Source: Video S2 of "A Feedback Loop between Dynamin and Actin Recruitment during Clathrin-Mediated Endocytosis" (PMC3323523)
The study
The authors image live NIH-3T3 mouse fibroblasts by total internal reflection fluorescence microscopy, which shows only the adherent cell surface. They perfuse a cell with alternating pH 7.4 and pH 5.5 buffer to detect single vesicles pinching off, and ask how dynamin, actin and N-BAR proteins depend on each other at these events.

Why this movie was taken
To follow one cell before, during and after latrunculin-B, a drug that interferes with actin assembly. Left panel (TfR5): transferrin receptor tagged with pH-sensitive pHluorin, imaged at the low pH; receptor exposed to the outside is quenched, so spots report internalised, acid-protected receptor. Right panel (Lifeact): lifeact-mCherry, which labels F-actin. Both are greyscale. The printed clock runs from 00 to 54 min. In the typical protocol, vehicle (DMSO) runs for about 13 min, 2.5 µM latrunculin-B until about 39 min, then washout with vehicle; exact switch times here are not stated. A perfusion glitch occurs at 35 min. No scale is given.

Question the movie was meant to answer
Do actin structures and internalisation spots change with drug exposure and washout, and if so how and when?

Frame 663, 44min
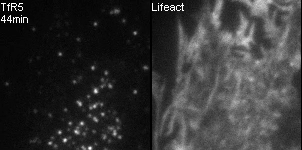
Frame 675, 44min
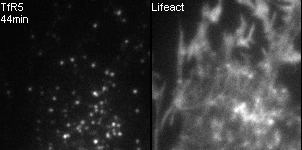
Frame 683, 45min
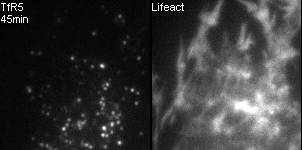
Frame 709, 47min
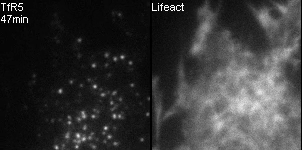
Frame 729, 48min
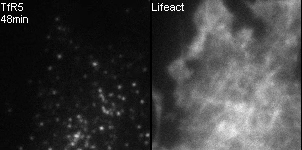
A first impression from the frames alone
Drug removal is followed first by a transient actin mass and wider gaps, before the cell re-spreads. Within about a minute of the drug label disappearing, Lifeact gathers into a dense mass, the left-flank loops partly vanish and gaps at the right, upper and lower-left edges widen. By 47 min the mass disperses into mesh and spreading follows. Simple reversal would predict immediate edge recovery. An overshoot of assembly from released monomers, loading a myosin-active cortex, could give one contraction pulse. This coordinated edge response is more than a local accumulation.

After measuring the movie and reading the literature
Actin gathers briefly when latrunculin is washed out
In the one mouse fibroblast filmed with an actin label, washing off an actin-blocking drug was followed within half a minute by actin brightening and being swept together while parts of the cell edge drew back for about three minutes, before the cell spread again; the cause was not tested.

What could not be tested comes first: no myosin, Arp2/3 or formin inhibition, no drug-free switch, and only one cell with an actin label. The cause is therefore inference.

In that cell the event is real. The drug label disappears at about 43.6 min. Lifeact in the lower centre had been flat; it passed 3 SD by 24 s and 10 SD by 40 s, and rose by about two thirds in just over two minutes. Dark gaps widened almost together with it, from 9% of the panel to 22% at about 190 s, then closed as the cell spread. The gaps were not in phase, and the lower-right corner filled instead of emptying.

Actin moved as well as brightened. Interior convergence in six consecutive kept frames exceeded every one of 177 in-drug frames, later reversing to expansion; kymographs show foci merging. Registration and receptor spots argue against drift or defocus. Gap widening alone is less distinctive: it ties its null at one of three thresholds, and drug addition produces as much. The first switch and the 35-min glitch gave no mass, but latrunculin could have hidden one.

Four other drug movies show membrane but not actin. S6 passes every retraction test: the gap grows, its border smooths, then it refills. S5 looks similar by eye and passes two of three membrane tests but neither mCherry test. S4 passes one of five and S3 none. S5 and S6 were already shrinking in drug. Retraction before spreading is thus clear in one of four, not general.

The reading I favour, at about 60%, is that monomers released by washout rebuild a connected cortex which existing myosin pulls inward once. Growth and merging of asters without much myosin is the main rival. Overshoot is not shown: during the pulse, whole-panel Lifeact stayed below its pre-drug value.

The source paper says only that actin dynamics resume. Figure 5B skips the interval and pooled plots hide it; Figures S3-S5 do not address it. The nearest paper opened, on DAAM1 nodes, already shows asters growing and merging within minutes of latrunculin-A washout while the edge deforms. What remains new is one inward sweep with withdrawal of several edges before re-spreading, seen once. Two likely papers could not be opened. This is a modest caution that early washout need not be simple reversal. Washout with blebbistatin and a vehicle-only switch would decide the cause.

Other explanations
1. Aster growth and merging by nucleators, with little myosin role (22%). For: published after latrunculin-A washout on a minutes scale, with edge deformation. Against: does not by itself explain withdrawal of several edges.
2. Calcium-mediated actin reset from flow or buffer switching (7%). For: shear flow gives transient inner actin with cortical loss, reversed in minutes. Against: rapid perfusion was constant; no mass at the first switch or the 35-min glitch, though latrunculin blocks that reset, so these controls are weak.
3. Height change in the TIRF field as main cause (6%), and probably a contributor. For: lower-right corner fills as other edges darken. Against: steady TfR5 spots to 691; foci move laterally.
4. Drift, scaling, splice or saturation (<2%): checks.
5. Continued drug-induced retraction (3% here): dark area was not rising in the 2 min before washout. It remains a serious rival for S5.

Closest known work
Nearest opened: PMC5070803 (passages). Same: after latrunculin-A washout, Lifeact nodes grow into asters that merge into a network within 1.67-6 min; the cell edge deforms during this, with lamellipodial protrusion and retraction. Differs: HeLa JW/MEF cells, latrunculin A, no one-off inward sweep with withdrawal of several edges in the passages read. What is left as new: that sweep and its order before spreading, in one cell.
PMC3199247 (passages): Dictyostelium actin clusters and propagating waves during recovery from latrunculin A; same idea of a transient state, different pattern and slower.
PMC5140269 (passages): calcium-mediated actin reset; transient inner actin with cortical loss, but calcium-driven and at the ER.
PMC3787384 and PMC2816186: likely relevant, tried, could not be opened.
PMC5007339 and PMC6171965: abstracts only; plausibility of actomyosin contraction only.

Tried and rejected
Drift, splice, saturation and focus loss as sole causes. Foci count rose only from 33 (659) to 43 (669), near a usual 30-34, then fell to 28 (681); too weak to show nucleation. Optical flow in dark areas is unreliable; only interior divergence and kymographs are used. First percentile masks suggested mCherry-channel peaks in S3 and S4; under trend-corrected nulls S3 fails both and S4 passes one of two. My first summary counted S5 as a repeat; its mCherry test fails both thresholds (0.076 v 0.337; 0.035 v 0.733, with a very noisy null), so it is now partial. 'General overshoot' and 'repeatable retraction' are dropped.

